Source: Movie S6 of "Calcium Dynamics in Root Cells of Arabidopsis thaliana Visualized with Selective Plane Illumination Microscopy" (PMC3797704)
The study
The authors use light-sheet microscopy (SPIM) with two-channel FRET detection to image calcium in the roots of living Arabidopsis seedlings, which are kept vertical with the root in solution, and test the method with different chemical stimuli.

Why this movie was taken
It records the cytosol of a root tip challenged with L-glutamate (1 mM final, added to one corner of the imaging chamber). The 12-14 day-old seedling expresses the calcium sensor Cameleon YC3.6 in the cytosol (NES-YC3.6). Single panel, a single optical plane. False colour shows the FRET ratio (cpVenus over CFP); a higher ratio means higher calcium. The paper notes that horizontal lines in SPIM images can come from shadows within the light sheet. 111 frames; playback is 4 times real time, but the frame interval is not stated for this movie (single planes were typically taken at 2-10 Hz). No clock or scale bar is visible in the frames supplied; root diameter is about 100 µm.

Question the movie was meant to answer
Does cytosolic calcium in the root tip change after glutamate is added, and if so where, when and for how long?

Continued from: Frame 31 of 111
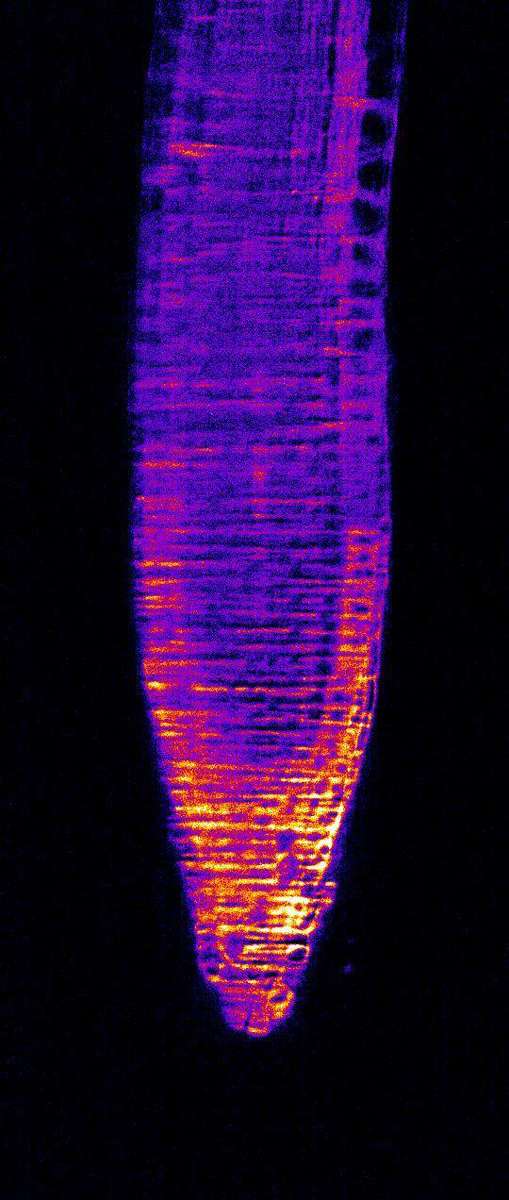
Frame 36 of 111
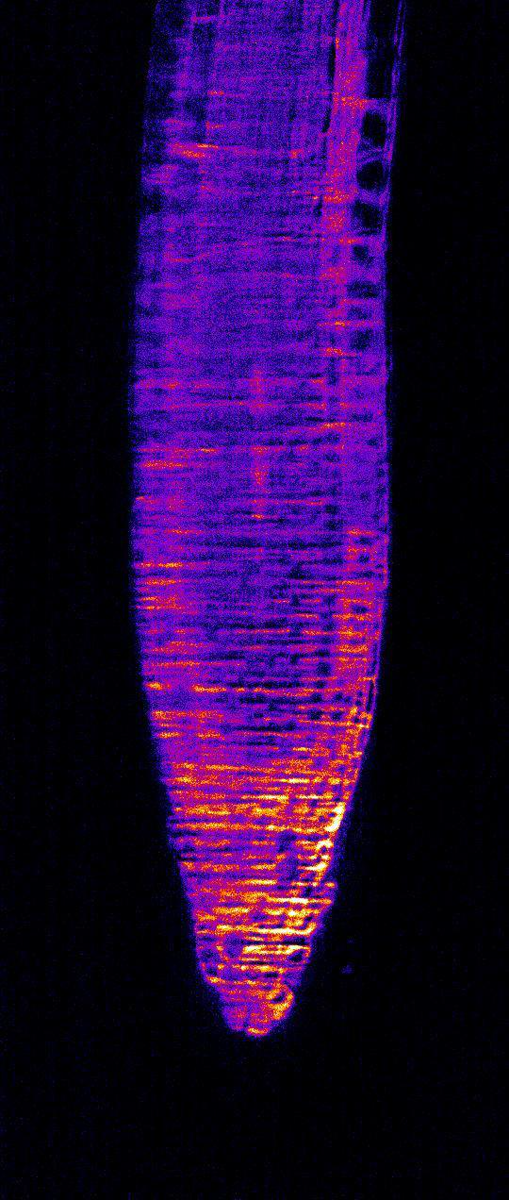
The first cells to respond are now clearing calcium from their cytosol, while later responders stay high. The meristem and flank nearest the cap lead: by frame 36 the strip on the flank opposite the lateral root cap has lost about two fifths of its rise, the inner cap about a third and the meristem behind the cap about a quarter. The epidermal file beside the lateral root cap sags from about frame 33 and has lost about a fifth. Outlines stay crisp, so this is recovery and not blur. It is also slower than the rise, which took only a few frames, and is still incomplete.

No washout is described, so glutamate is probably still present. Channels may be closing or desensitising while Ca²⁺-ATPases and exchangers return calcium to the wall and stores.

The older file inside the vacuolated surface cells and the stretch just behind the epidermal edge hold their rise, and the faint core group extends away from the tip, so cells that joined later, whether older or deeper, run on a later schedule. That core signal could reflect glutamate seeping inward or relay between cells; the frames cannot separate these.

On the cap flank, a small group of outer cells fills in and stays near its peak, so calcium is lingering there.

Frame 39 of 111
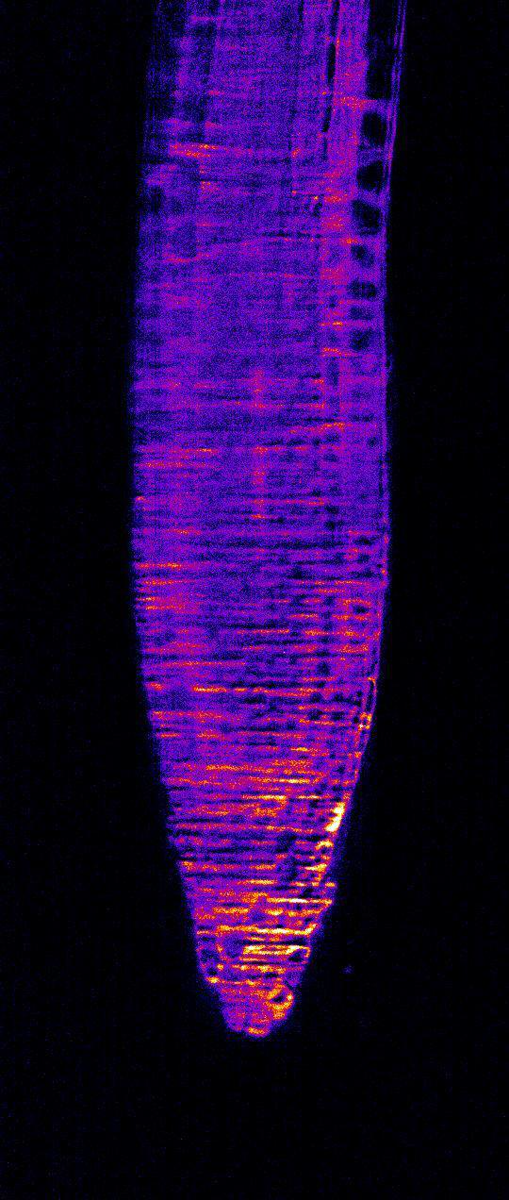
Most of the responding cells are now clearing calcium, and the recovery is beginning in the older tissue. Beside the lateral root cap, the epidermal file's Cameleon ratio falls by similar steps in each frame and has lost a little over half of its rise by frame 39, so its former boundary is barely distinguishable. The inner cap, the opposite flank and the meristem behind the cap fall too, and the opposite flank nearest the cap, the earliest to respond, is closest to rest. Steady loss over several frames fits pumps working on a cytosol into which entry has largely stopped.

The older file inside the vacuolated surface cells, which still held its rise at frame 36, begins to fade along its length while its neighbours stay crisp. The faint core group weakens only slightly.

Clearance is uneven near the tip: an arc of inner meristem cells stays higher than the outer cells around it, perhaps because inner cells responded later or extrude calcium more slowly. A small group of outer cells on the cap flank also lags. At rest these cells showed only a thin bright line; they are now a filled bright patch, so much of this signal is calcium from the response and not just their high resting ratio.

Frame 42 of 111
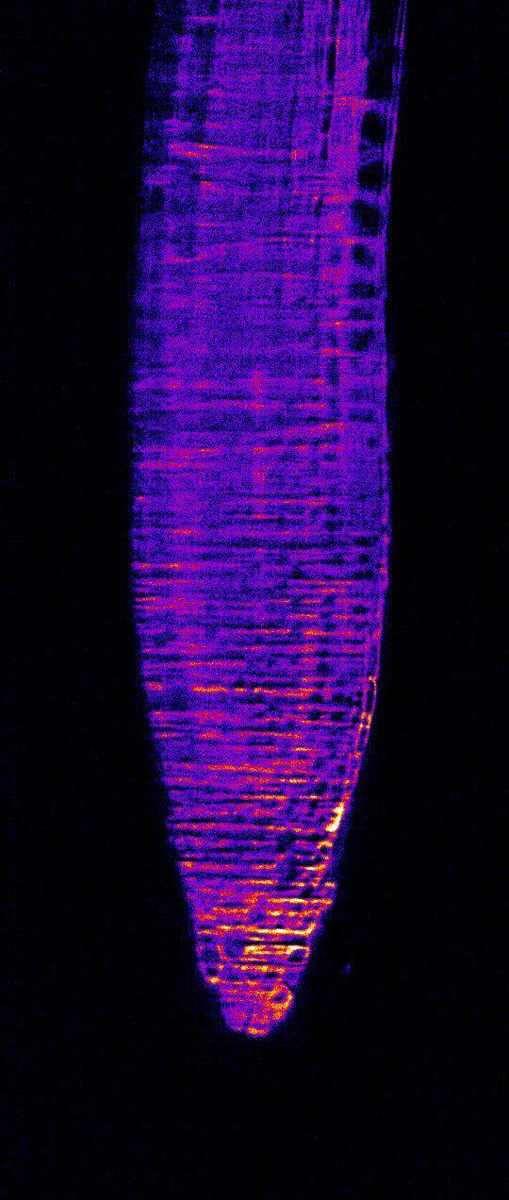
The outer and cap cells are now well into their recovery. The epidermal file beside the lateral root cap sinks until its dark spaces, probably nuclei or small vacuoles, stand out again, with more than four fifths of its rise gone. The thin lateral root cap rims beside it stay bright and crisp, so focus loss cannot explain the drop.

In the inner meristem, the part of the lagging arc nearest the cap fades quickly, mostly between its brightest bands, so these cells can clear calcium and were probably just later. Cells slightly farther from the tip in the same arc hardly fall, so the signal now lies deeper and farther back than the outer cells that began it. The core group and the older file dim slowly.

The inner cap and the bright group on its flank keep falling but remain above their resting level, the flank group most clearly. With no washout described, this return suggests that the cells shut down entry even while glutamate remains.

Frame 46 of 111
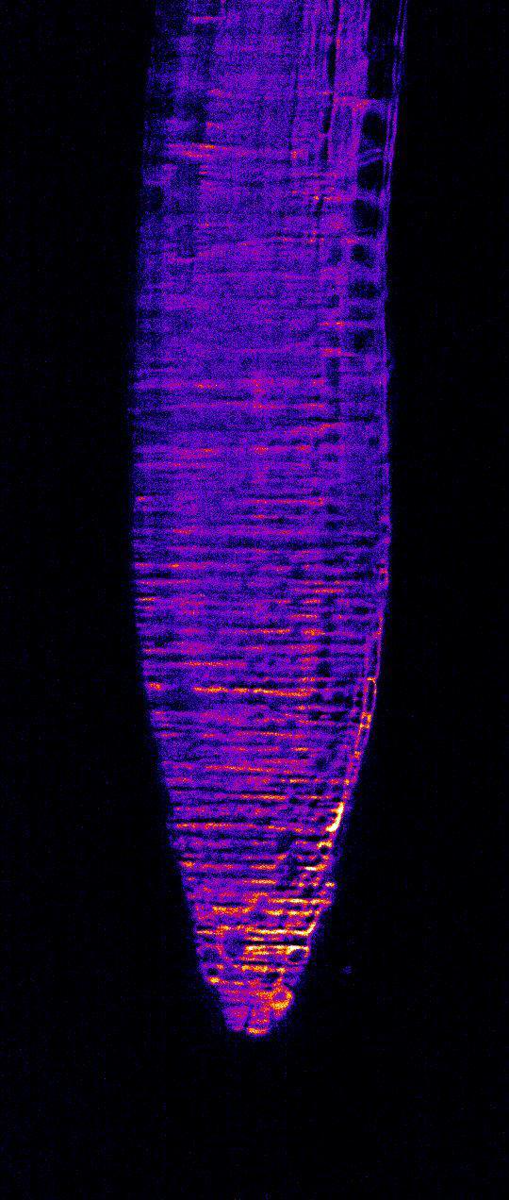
The mid-root core cells are now recovering after the outer cells, while calcium stays up in the inner meristem. The core group, which had barely weakened by frame 39, loses its higher Cameleon ratio gradually from frame 42 to 46: its tipward part fades into the surrounding tissue, while a faint patch remains farther from the tip. A parallel inner strip toward the flank opposite the lateral root cap dims too. The bands crossing both stay visible and in place, so falling calcium explains this better than lost focus.

The inner meristem behaves differently. The arc just inside the recovered outer files has lost little, and the core it encloses rises weakly over these frames. Calcium changes therefore come latest at the centre of the tip, as if glutamate reached these cells slowly or neighbours relayed a signal inward; which of these applies remains open.

Beside the lateral root cap, the epidermis falls only slightly, as expected near rest. The inner cap also dims between its rims, but a dark compartment opens there, so refocusing may contribute. The bright outer cells on the cap flank continue to clear. No second rise appears in the cells that have recovered.

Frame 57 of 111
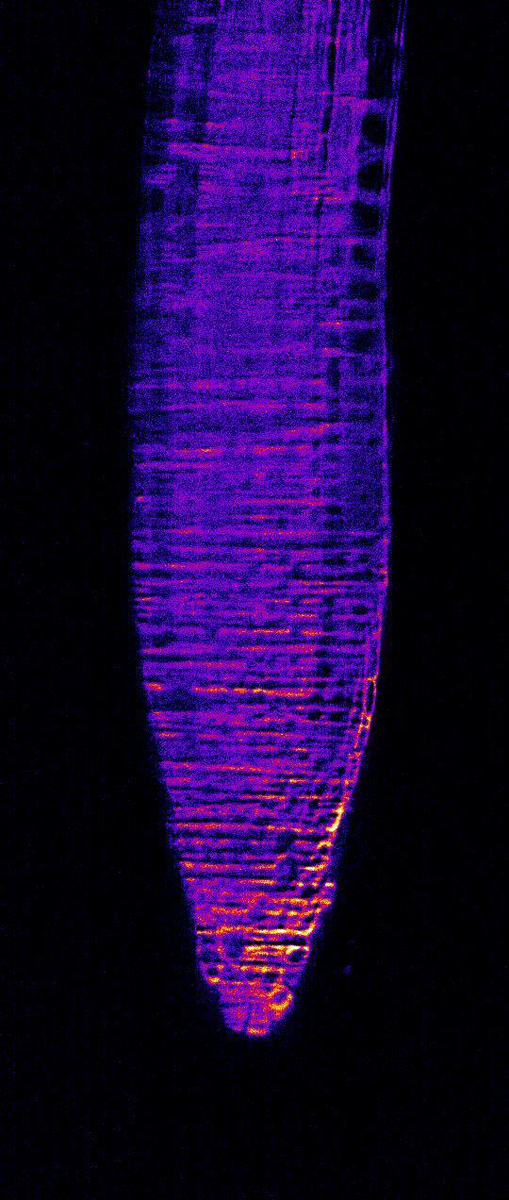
The root is settling back toward rest from the outside in: outer and older cells finish clearing calcium, while the inner meristem stays slightly raised. In the mid-root core, the faint patch left at frame 46 is largely gone by about frame 50, while the bands crossing it stay in place, so this is removal of calcium and not blur. The older file inside the vacuolated surface cells also comes close to its resting ratio by frame 57.

The inner meristem runs later. The arc inside the outer files fades slowly, and the core it encloses reaches a weak, broad maximum at about frames 50-57, clearest in its transverse bands and accompanied by a small gain between them. The rise is far smaller than the one in the outer cells, and sharpness is steady, so a late weak calcium signal at the centre is the likely reading.

The stretch behind the epidermal edge completes its own fall, until it again forms a low zone beside the brighter core. The bright group on the cap flank returns to its thin resting line by about frame 50-57, so its long-lasting patch was lingering calcium on top of a high resting ratio. No cell group that has recovered starts a second transient.

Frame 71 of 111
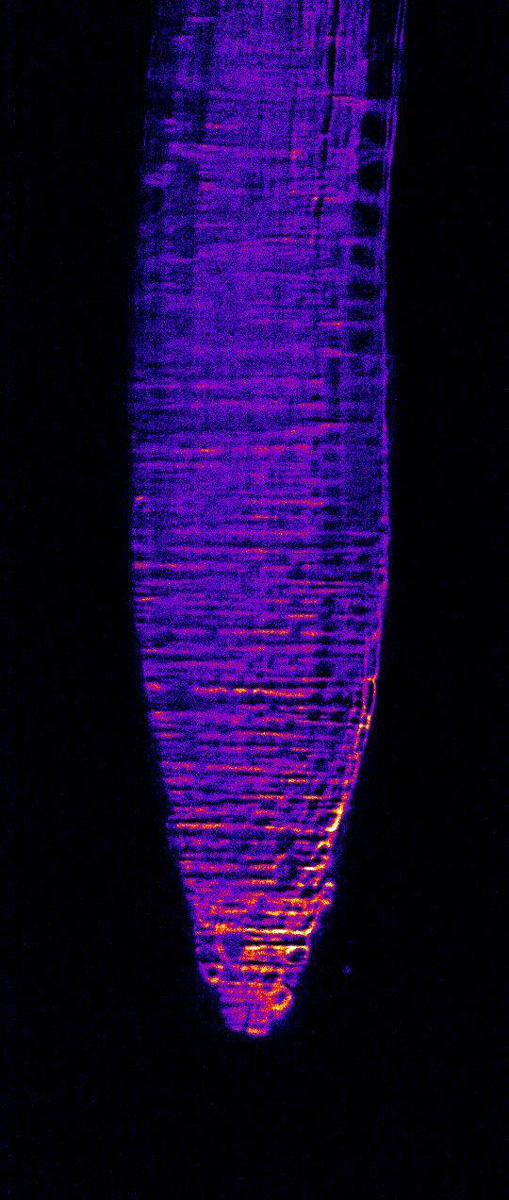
The outer root cells now hold their cytosolic calcium at rest, with no second transient through frame 71, while the inner meristem slowly loses the small excess it had at frame 57. The arc of inner cells falls most and the core it encloses only slightly, at steady sharpness, so slow removal is the likely cause. Such a slow tail would fit weaker extrusion in small inner cells, or glutamate and calcium leaving the tissue's interior gradually.

In the older tissue, the outer files on the flank opposite the lateral root cap dim slightly to their resting level, so the edge between them and the brighter core stands out more. The bands and vacuole outlines there stay in place, so these cells are probably finishing their own recovery. The probable epidermis barely changes, as expected when pumping balances the resting leak. The cap and its flank group keep their high resting ratio, except that the extreme apex drifts slightly lower, which tilt or bleaching could produce.

If glutamate is still in the chamber, as the lack of a described washout suggests, its continued presence is not re-triggering entry. That fits channels that have desensitised or closed, but only a second dose could test whether the cells are refractory.

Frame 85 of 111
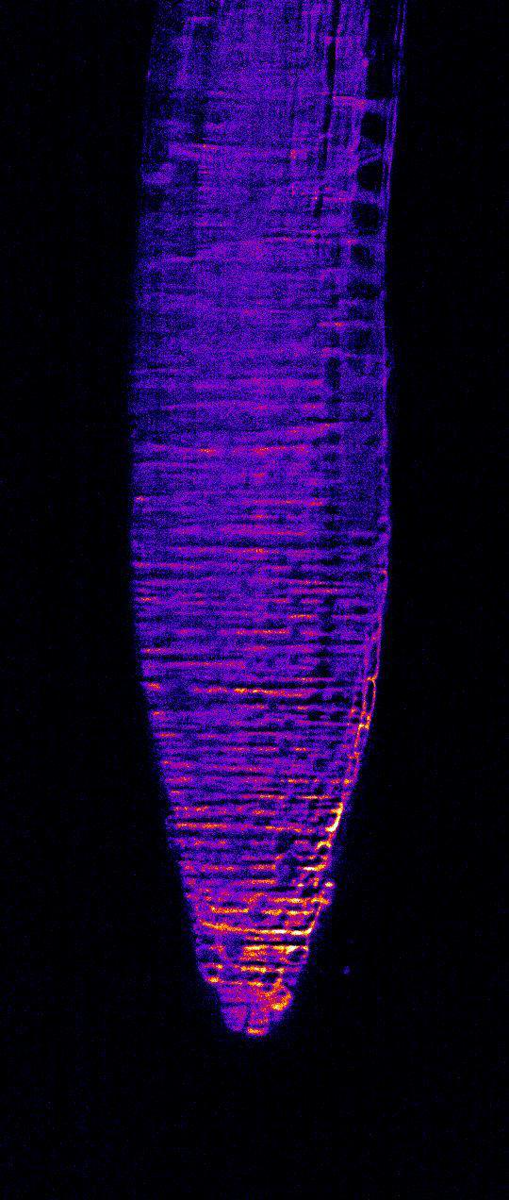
The root cells stay close to resting calcium through frame 85, with no second transient. In the mid-root the inner cells keep nearly the same Cameleon ratio and the same pattern of bands. The outer stretch behind the lateral root cap stays lower than the core, so pumping and leak appear balanced. The slight dimming in older outer files that I described at frame 71 does not develop into a clear further fall, which suggests that any calcium removal there is nearly finished.

Only the cap looks different. By frame 85 the rounded cell near the apex, a bright rim around a dark compartment at frame 71, has largely filled in, and neighbouring compartments are less distinct. The lateral root cap rims stay crisp and no rise spreads from the apex, so a small tilt or shift of the tip through the plane is more likely than new calcium entry, though a change within that one cell cannot be excluded.

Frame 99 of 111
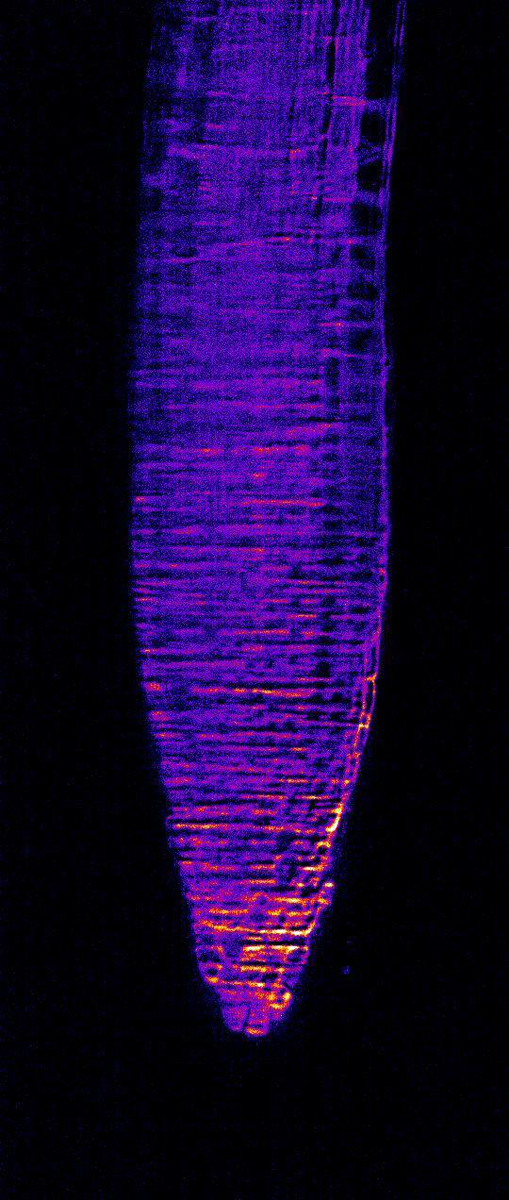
The root cells remain at rest through frame 99, more than 70 frames after the response began, and no second calcium transient appears. In the older tissue the core, the vacuolated surface cells and the thin cytosol between them keep the same Cameleon ratio, apart from frame-to-frame noise. This extended plateau suggests that pumping and leak are balanced there. Only the inner meristem still drifts down by a very small amount, near the end of its slow recovery.

At the tip, cap cells regain rims around dark compartments, including the rounded cell near the apex that had filled in by frame 85. The cytosol brightens at the rims as the interiors clear, so the earlier filling was most likely a shift in focus and not calcium entry. The lateral root cap cell keeps its closed rim around a dark interior, so any shift of the plane is slight. The high cap-to-flank ratio persists, much as before the response.

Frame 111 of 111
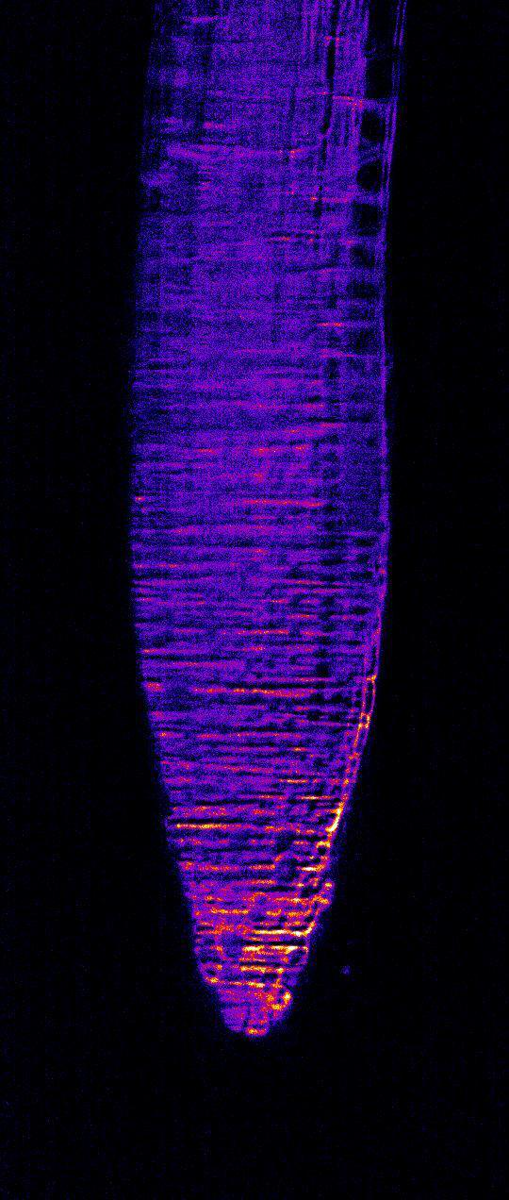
The root cells end the movie at or very near rest, with cytosolic calcium steady and no second transient through frame 111. In the older tissue, the outer files opposite the lateral root cap look slightly patchier and one long band across the files weakens. The cytosol around the vacuolated surface cells keeps its Cameleon ratio, so a small shift in plane or light-sheet shadowing explains this better than further calcium removal.

Over the whole movie, the root tip made one transient. Calcium rose within a few frames from frame 27, first in outer cells beside the meristem, then across the inner cap and the meristem behind it, and within two or three frames in the older outer files; core cells came later and more weakly. Outer cells had recovered by about frames 43-47 and the older files by about frame 57, while the inner meristem returned slowly until about frames 90-100. Fast entry followed by slower pumping fits this shape, and the quiet tail suggests that channels closed or desensitised if glutamate remained. The extreme apex ends somewhat below its starting ratio, probably through tilt or bleaching. The movie cannot identify GLRs as the route or exclude a response to the addition itself; that would need mutants or blockers, and a solution-only control.

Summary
Root cells keep cytosolic calcium low by pumping it into the wall and internal stores, so briefly opened channels can produce a large signal. Cameleon YC3.6 reported a stable resting pattern through frame 26, with a higher ratio in the cap and lateral root cap; blurring and refocusing from frame 10 were probably optical or mechanical. Similar blurring precedes the response in the companion ATP movie, so it probably accompanies the addition of solution.

At frame 27 calcium began to rise in outer cells on both flanks of the meristem. By frames 28-29 it was high along both flanks, across the meristem behind the cap and in the inner cap, and older outer files were joining. The rise gathered pace from the tip toward older tissue over two to three frames. A faint mid-root core group followed from about frame 29. Recovery ran in a similar order: outer cells and inner cap from about frame 33 to 43-47, older files by about frame 57, and inner meristem cells last. The meristem core rose only weakly, peaked near frames 50-57 and faded until about frames 90-100. No second transient appeared through frame 111.

This shape fits rapid entry, possibly with store release, followed by slower pumping. Channels probably closed or desensitised if glutamate remained; reduced responses to a second glutamate dose are reported in rice roots (PMC4783324). Times stay in frames because the interval is unknown.

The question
Yes, cytosolic calcium changes, but the movie answers the question only partly. Where and in what order are fairly clear: outer cells beside the meristem first, then the inner cap and the meristem behind it, then older outer files, with weak late signals in the core. Only the extreme apex gained little. The response lasted about 15-20 frames in the outer cells, about 30 in the older files and 60 or more in the inner meristem; durations in seconds cannot be given.

The moment of glutamate addition and its arrival are not visible, so the delay is unknown. One root without a solution-only control cannot show that glutamate, rather than mixing or touch, caused the rise. The caution is real: in another study of Arabidopsis roots, control medium alone also triggered calcium spikes in some reporter lines, later than glutamate did (PMC7503278).

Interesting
First, the strong epidermal response ended at a fixed edge, but cells behind it also rose, less and about a frame later. The companion ATP movie, apparently of the same root, shows an edge at the same place. It therefore probably marks a standing difference between cells, perhaps in maturity or responsiveness, or in how they are imaged, and not a limit set by glutamate. I am confident of the edge, less of its cause; cell-wall and developmental-zone markers with single-cell traces across doses could test this.

Second, calcium rose from tip to older tissue in the outer files, and core cells rose and recovered later than outer cells. In the companion ATP movie the meristem core also responds late, and much more strongly. Glutamate may arrive in that order or seep inward slowly, or neighbours may relay a signal. The order is convincing, its mechanism open. Fast volumetric imaging with local glutamate delivery, in GLR mutants and with plasmodesmata blocked, could help separate these routes.

Third, the cap and lateral root cap kept a high ratio before and after the transient. The inner cap responded strongly from that high level, and a group of outer cells on its flank cleared late, while the extreme apex barely responded and drifted down. Outermost cap cells may respond weakly, but confidence is low because optics, tilt and bleaching could contribute. In situ calibration, a calcium-insensitive FRET control and imaging from several angles would test this.

